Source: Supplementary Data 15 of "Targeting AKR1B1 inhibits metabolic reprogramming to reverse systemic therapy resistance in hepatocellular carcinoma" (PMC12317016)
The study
The authors study drug resistance and metabolism in human hepatocellular carcinoma (liver cancer), using cell lines, mouse xenografts and organoids grown from patients' tumours. They test lenvatinib, a tyrosine kinase inhibitor used against advanced liver cancer, and epalrestat, an inhibitor of the metabolic enzyme AKR1B1 that is approved for diabetic neuropathy.

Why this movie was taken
To follow patient-derived liver cancer organoids during treatment. Four panels run side by side, left to right: DMSO (solvent control), epalrestat, lenvatinib, and lenvatinib + epalrestat. Concentrations given for the organoid experiments are 53.96 µM epalrestat and 50.61 µM lenvatinib, the same in combination. The images appear to be brightfield, with no fluorescent marker; each panel shows a round area containing many organoids. The printed clock runs from 0 h to 48 h; the interval between frames is not stated. Scale bar 500 µm. Which patient's organoids are shown is not stated for the movie, and the dark curved lines at some edges are not labelled.

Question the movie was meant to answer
How do the organoids look and change over 48 h under each of the four treatments, and do the treatments differ?

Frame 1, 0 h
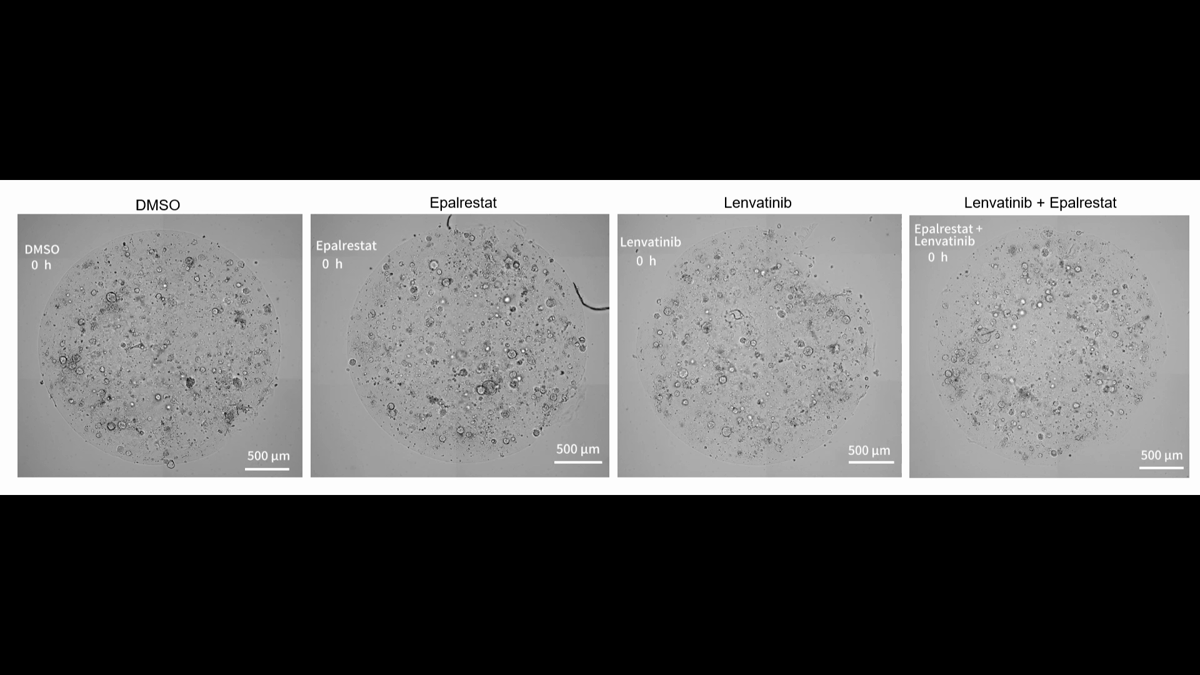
Each panel holds tumour cells from a liver cancer patient growing as organoids, probably inside a dome of matrix gel, which would explain the round boundary nearly 3 mm across. In such cultures, cells adhere to one another, polarise and divide into small epithelial balls, some solid and some enclosing a fluid-filled lumen that is maintained by tight junctions and ion transport.

Lenvatinib blocks VEGF, FGF and PDGF receptors, RET and KIT. With no vessels evident here, it presumably acts on the tumour cells directly, and about 50 µM is far above the nanomolar doses that inhibit its main kinases, so off-target stress is possible. Epalrestat inhibits AKR1B1, which uses NADPH to reduce glucose to sorbitol and also clears reactive aldehydes. The experiment asks whether removing that metabolic support makes lenvatinib more damaging.

At 0 h all four cultures contain intact organoids, mostly about 40–100 µm across. Many have smooth rims and clear centres, consistent with a lumen, although focus also affects this brightness. Others are compact and dark, among single cells, fragments and irregular clumps, so some dead material probably predates treatment. The combination culture looks no more damaged than the others, giving a broadly comparable baseline despite local differences in density.

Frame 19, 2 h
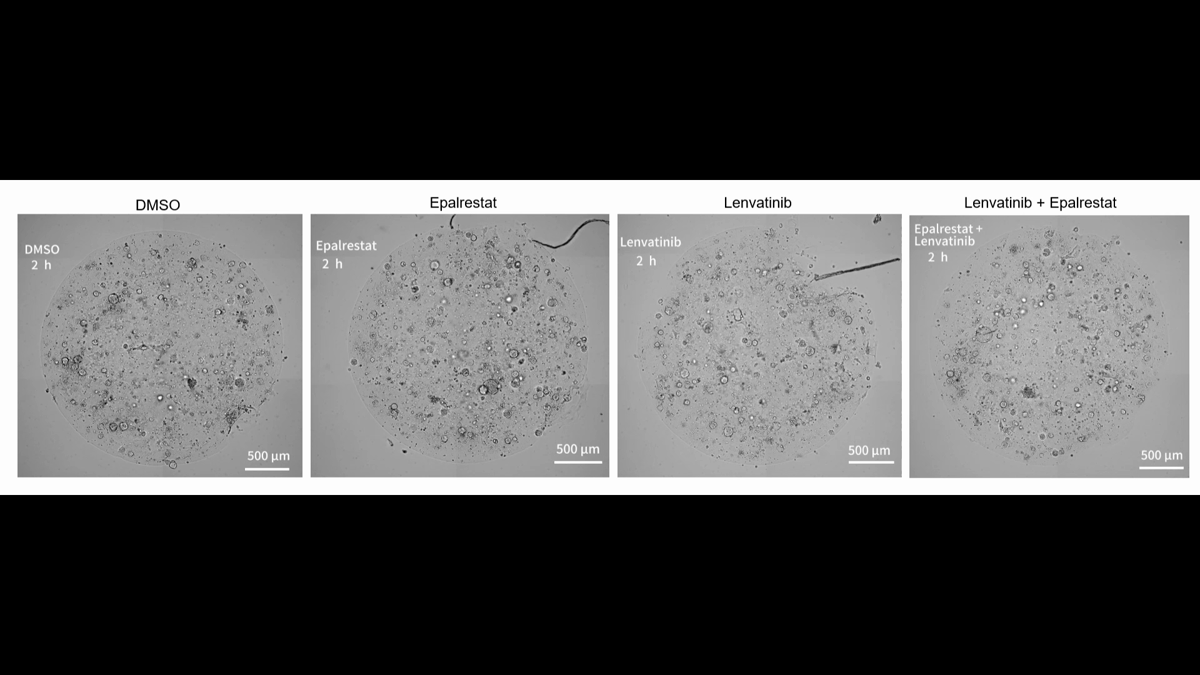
Over the first two hours most organoids keep their structure in all four cultures. Smooth rims and clear centres persist even under both drugs, so any early kinase or AKR1B1 inhibition has not yet caused widespread loss of epithelial integrity. Signalling and redox balance can shift within minutes to hours, but visible shrinkage or death usually takes longer.

The clearest local change is in the combination culture, where an irregular cell clump looks darker and rounder, and the faint strand running from it toward neighbouring organoids is no longer evident. Its cells may have released some attachments and contracted. However, its dark area does not shrink, and many structures in the same gel also sharpen over this step, so a focus change explains at least part of it. Under lenvatinib, a thin-walled organoid that was folded inward at 0 h opens into an angular oval, probably by unfolding its wall or taking up fluid. In DMSO the large ring-shaped organoids persist.

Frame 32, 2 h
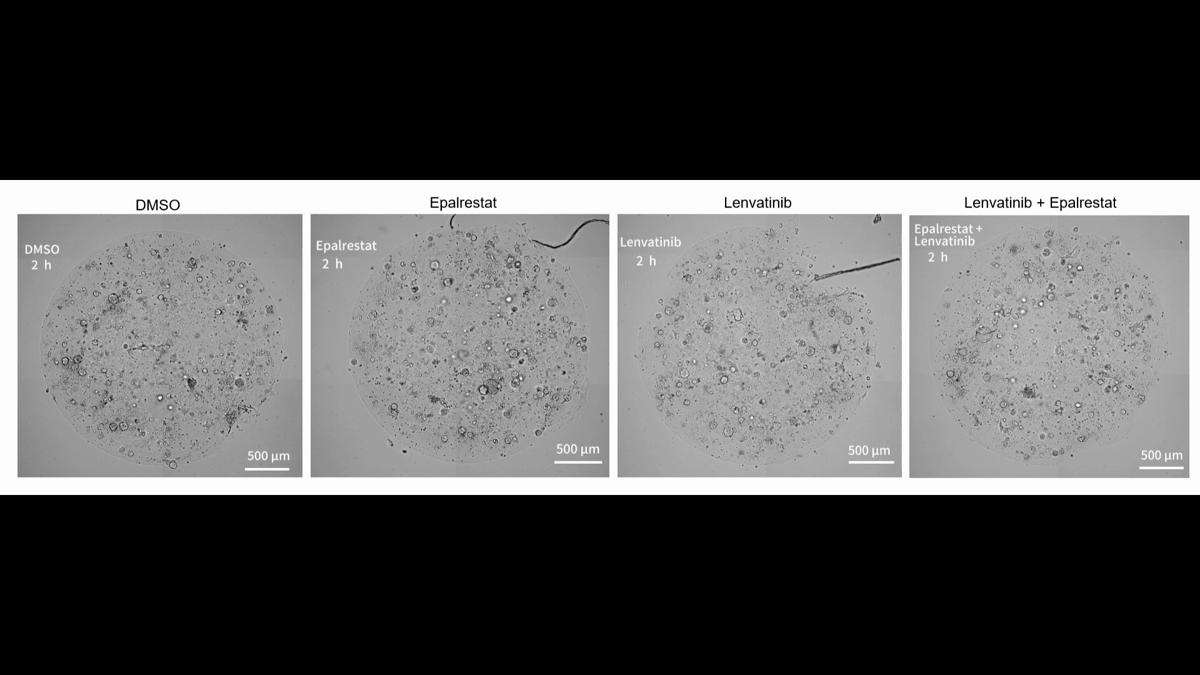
The organoids show no change in any of the four cultures, and because the clock still reads 2 h, this appears to be the same time point held on screen. No biological time has demonstrably passed, so the match says nothing about whether the cells are stable, tolerating the drugs or beginning to fail.

The held view does show that the lenvatinib culture still contains rounded organoids with distinct rims at 2 h, so many epithelial walls remain intact despite the high dose. Near the gel edge, a few angular or elongated structures lie among them, possibly spreading tumour cells, residual stromal cells or debris, which brightfield cannot tell apart. The contracted clump in the combination culture is also unchanged, so whether its cells are dying or merely remodelling remains open until a later time point.

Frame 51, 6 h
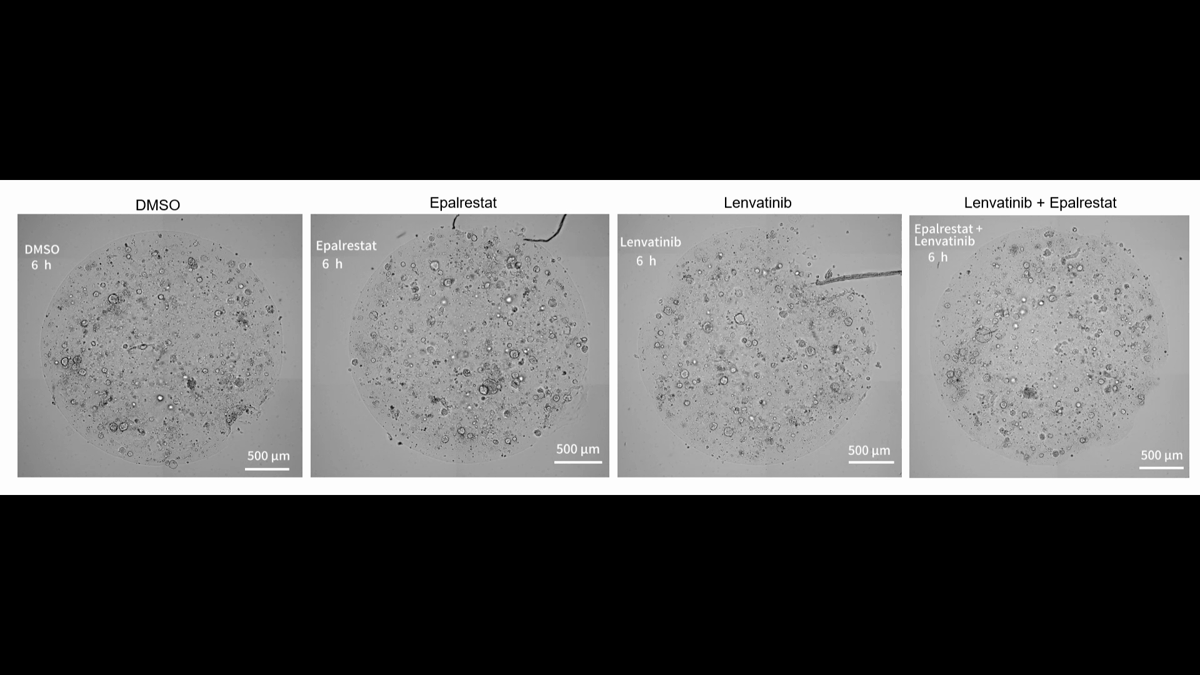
By 6 h the epithelium is still largely intact in all four cultures. Most organoids keep their position, size and distinct rims, so neither drug nor the pair has yet caused widespread lumen collapse or cell shedding. Stress signalling or redox imbalance may already be building inside these cells, but brightfield cannot report it.

In the combination culture, the dark cell clump stays about the same size through 4 and 6 h, so it shows no steady contraction or disintegration, though cells that died early could also remain as a compact mass. Nearby ring-shaped organoids keep clear walls. A broad, faint patch about 200 µm across, present beside one of them since 0 h, becomes a more distinct star-like sheet between 4 and 6 h. Its cells are probably drawing together on shared attachments, which would thicken the sheet and raise its contrast. Elsewhere in the gel, a translucent funnel-shaped sheet narrows in a similar way. With this little change elsewhere, the treatments cannot yet be separated, and resistance cannot be inferred from survival this early.

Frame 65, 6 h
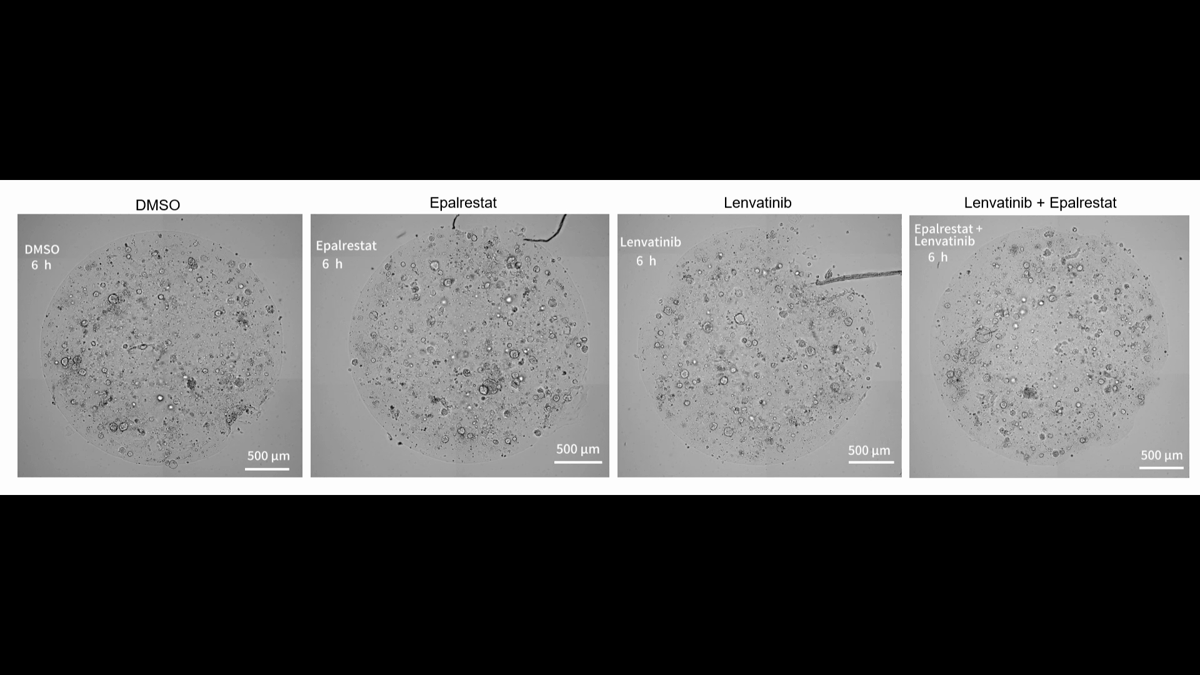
The organoids do not change in any of the four cultures, and the clock still reads 6 h, so this is most likely the same time point held on screen. The match is no evidence of stability or drug tolerance.

The held view does show how varied the tumour structures in the combination culture are at 6 h. Small organoids with sharp rims and clear centres, probably sealed epithelium around a lumen, lie among the dark contracted clump, a loose arc of small rounded bodies and scattered single cells or fragments. The arc could be a loosening cell group or debris left from plating, and brightfield cannot tell which. Because such irregular material was already present at 0 h, it is weak evidence of killing. A more convincing drug effect would be clear-centred organoids darkening, shrinking or losing their rims in larger numbers than under DMSO, and that is not seen here.

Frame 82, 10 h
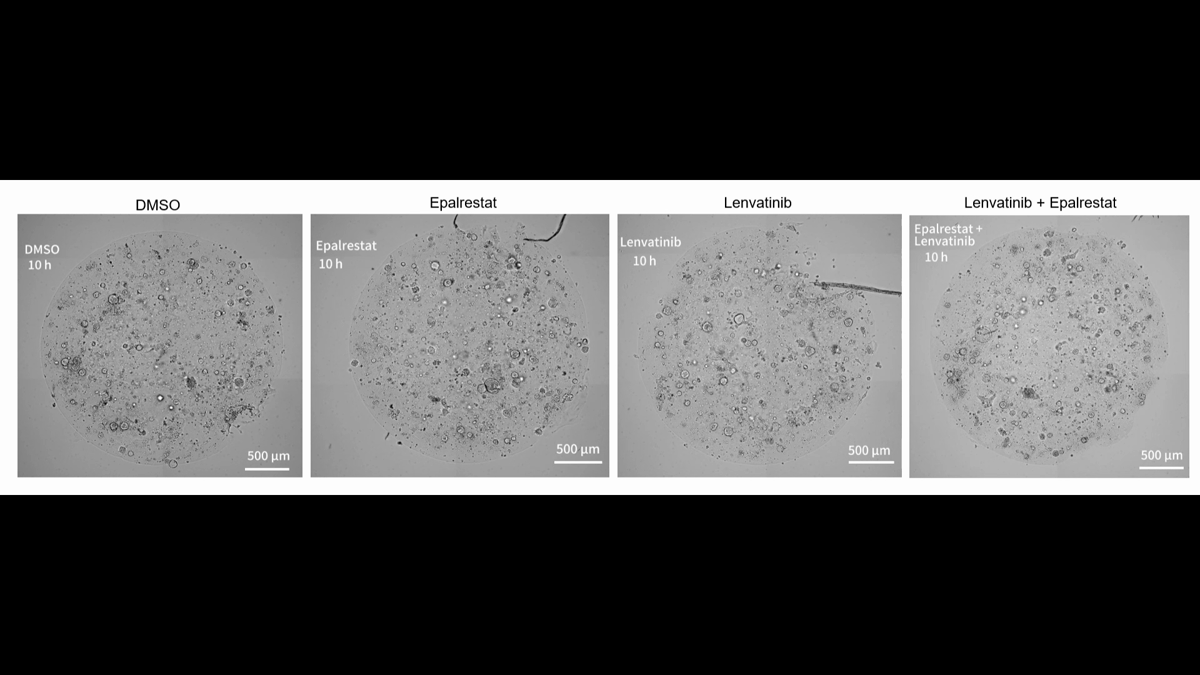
By 10 h, most organoids under DMSO, epalrestat or lenvatinib alone hold their epithelial structure, but hollow organoids in the combination culture begin to lose clarity. Fewer of its organoids still show a distinct dark rim around a clear centre, roughly half as many as at 2 h, while the other three cultures keep nearly all theirs. Fluid may be leaking from lumens, or cells thickening and filling them. Its largest thin-walled ring, about 130 µm across, persists, so this is not general collapse, and a focus change inside this gel could contribute.

Also in the combination culture, the star-like cell sheet draws into a darker crescent with pointed arms. Sustained contraction by attached cells would do this.

With epalrestat, one of the largest organoids, in the lower part of the culture, has an incomplete outline at 8 h and a fuller, rounder one at 10 h, with a fold inside. Its wall therefore did not collapse.

The dark strand beside the lenvatinib culture swings while the organoids stay put, so it is probably a loose fibre rather than migrating cells.

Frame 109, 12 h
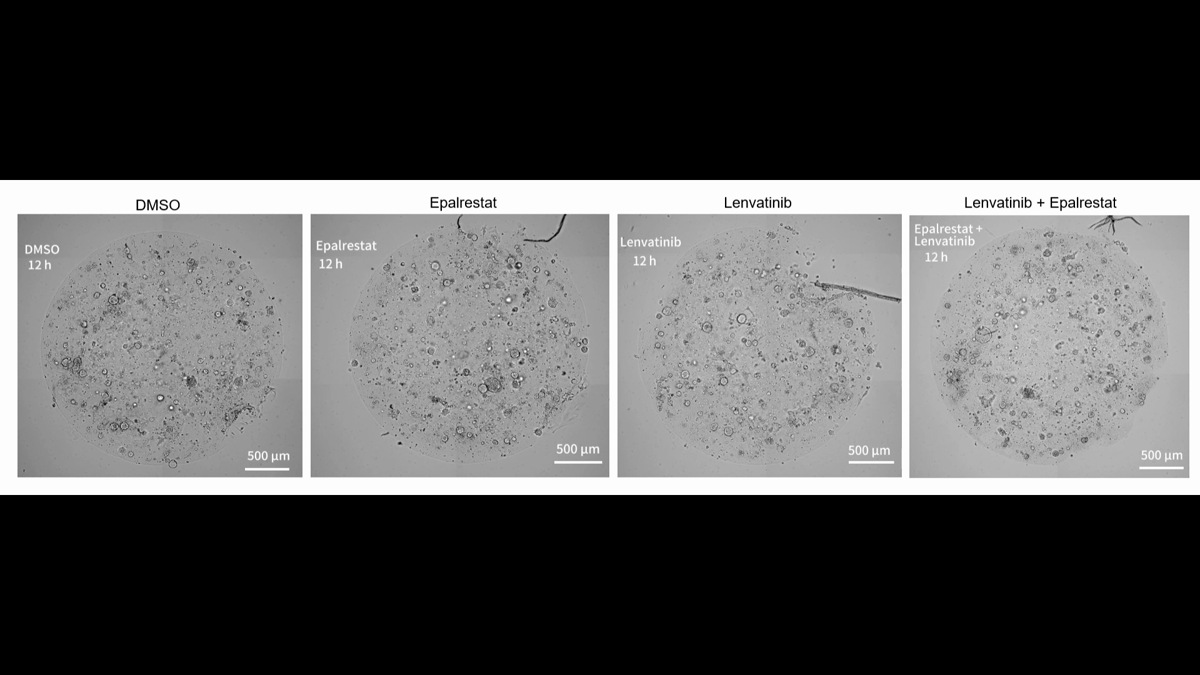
Between 10 and 12 h the clearest single change is under lenvatinib, where a large thin-walled organoid rounds up. It goes from an angular oval of about 105 by 120 µm to a nearly circular ring about 100 µm across, so it did not gain volume. Its cells have probably rebalanced wall tension against lumen pressure, or released an attachment that had pulled it out of round. Pumping of ions and water may hold the lumen open, but refilling is not needed to explain this shape. A faint, thin outline beside it is clearer than at 10 h, perhaps a second membrane or a gap in the gel.

In the combination culture, a compact cell group at the gel margin becomes a loose chain, and a small ring-shaped organoid just outside the nearby edge is no longer seen. A branched object, probably a fibre or debris, moves in beside them at the same step, so mechanical displacement is as plausible as drug-induced loss of adhesion. Deeper in this gel, rings remain fewer than in the first hours but do not drop further over this step.

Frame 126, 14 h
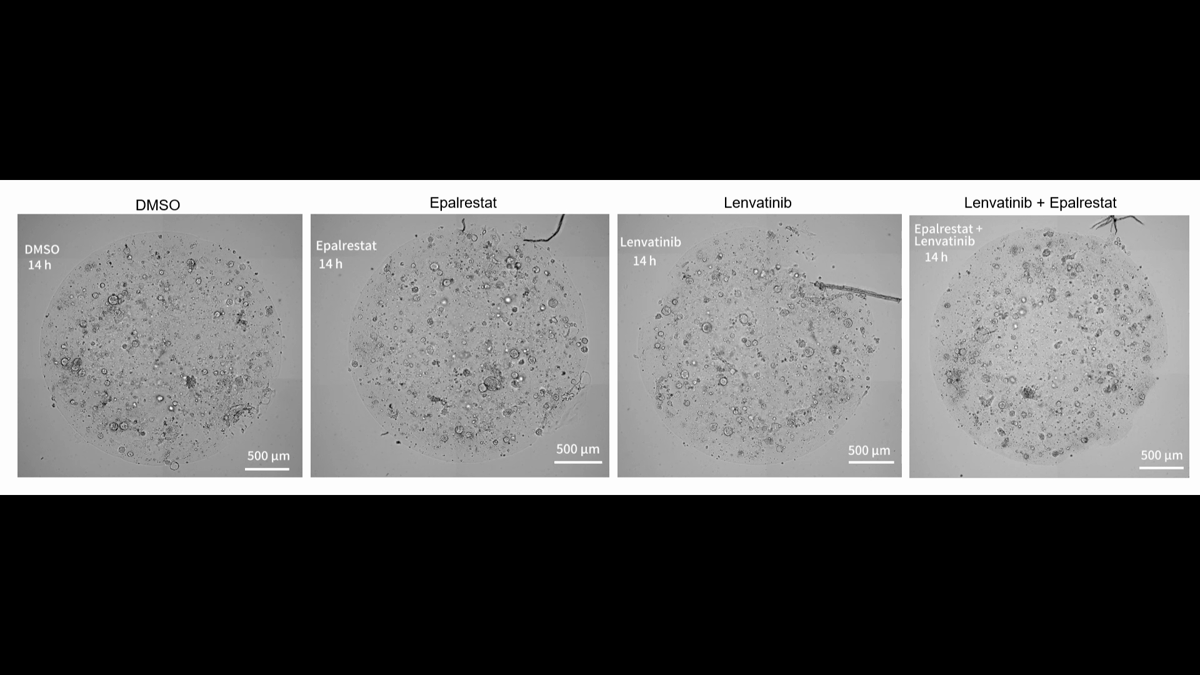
In the combination culture, hollow organoids are losing their clear lumens by 14 h. A pair of bright-centred organoids near the gel's upper margin, still glassy at 8 h, turns dull and irregular, and a neighbouring group of rings near the opposite side grows darker. Rings with clear centres fall to about half their 12 h number here, while DMSO and epalrestat keep theirs. Loss of lumen fluid, cells filling the lumen, or thickening of the wall would each produce this, through weakened ion pumping or junctions. Focus could alter single rings, but fine detail elsewhere in the gel stays sharp.

Under lenvatinib, the large thin-walled organoid has a paler rim at 14 h and is only slightly narrower. That is weak evidence of leakage, because a small focus shift would fade the rim too.

At the combination gel margin, the loose chain is now bunched against the fibre tip, while organoids deeper in the gel keep their places. That favours mechanical dragging for the chain, and separates it from the lumen changes farther in.

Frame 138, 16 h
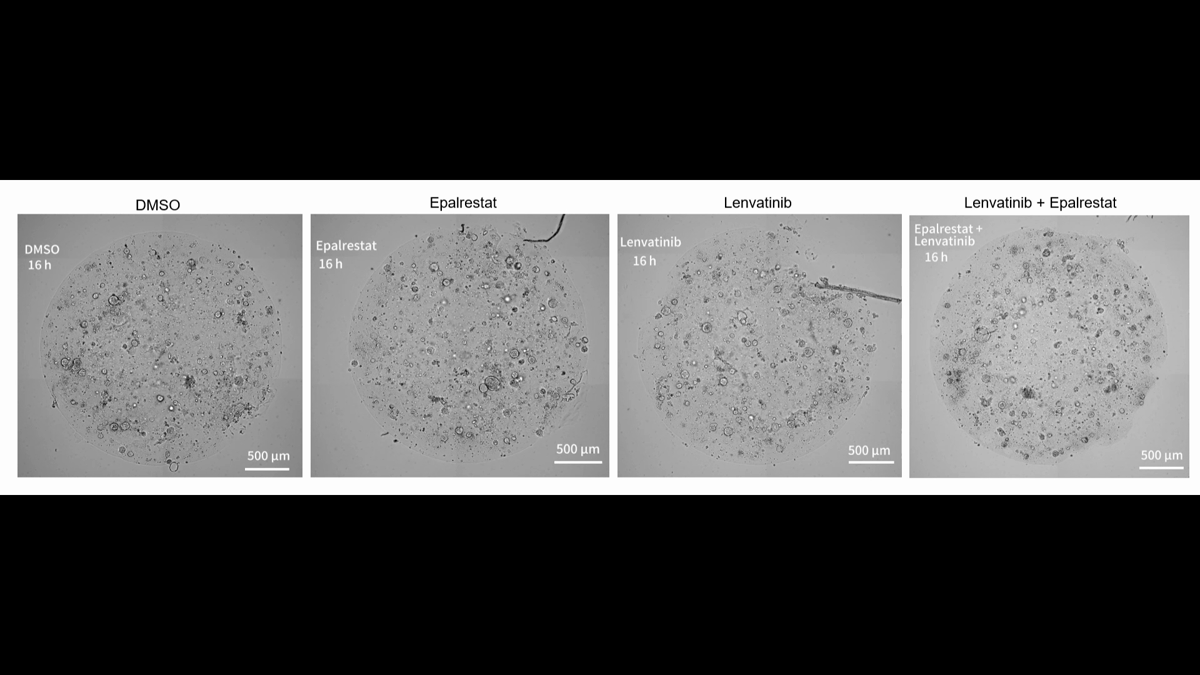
By 16 h the combination culture is separating from DMSO. Dark, compact bodies rise from 14 to 25 between 14 and 16 h, and a tight group of former rings near the margin is now mostly dark. DMSO and epalrestat show no such rise. The epithelium has probably lost lumen fluid and condensed, through failing pumping, junctions or survival, although brightfield cannot say which. The star-like sheet draws in further, to a compact mass about 140 µm across. The largest thin-walled ring keeps its outline, so the change is uneven between organoids.

This gel also transmits less light relative to the surrounding medium than at the start, unlike the other three. Cell products, drug precipitate or compaction of the matrix could cause that, and it may exaggerate the dark appearance.

At the margin, the branched fibre has mostly withdrawn and the cell group it had touched stays behind as a tighter, darker cluster. These cells did not follow the fibre, so they probably still adhere to one another or to the gel edge. Elastic recoil of the matrix or active contraction could have tightened them.

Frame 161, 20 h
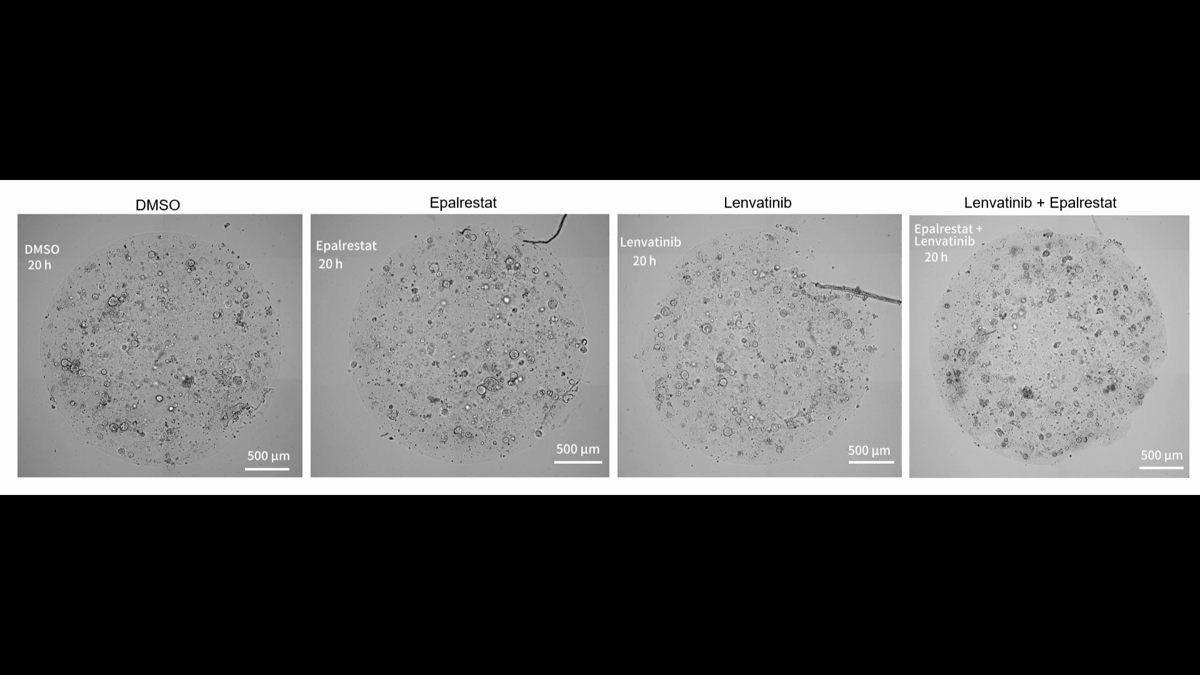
Between 16 and 20 h the largest hollow organoid in the combination culture begins to fail. Its thin wall, round at 16 h, is irregular by 18 h and wrinkled around a granular interior at 20 h. The lumen has probably drained, letting the wall buckle inward. A straight dark strand crosses this organoid and has done so since 0 h, so it is probably a fibre rather than a new cell process. Smaller organoids around it are increasingly dark and compact, whereas DMSO and epalrestat keep many clear rings. Lenvatinib alone keeps fewer than at the start.

Under lenvatinib, the large thin-walled organoid holds two clear compartments at 16 and 18 h, and the upper one pales and overlaps the lower by 20 h. Its lumen is probably divided by a wall, or two cysts lie together. Beside it, a thin, faint outline studded with small cells encloses a separate, wider space.

Below it, an irregular cell group with spread edges gathers by 18 h into a denser rounded head on a stalk, then holds to 20 h, as if some attachments had released and the cells contracted.

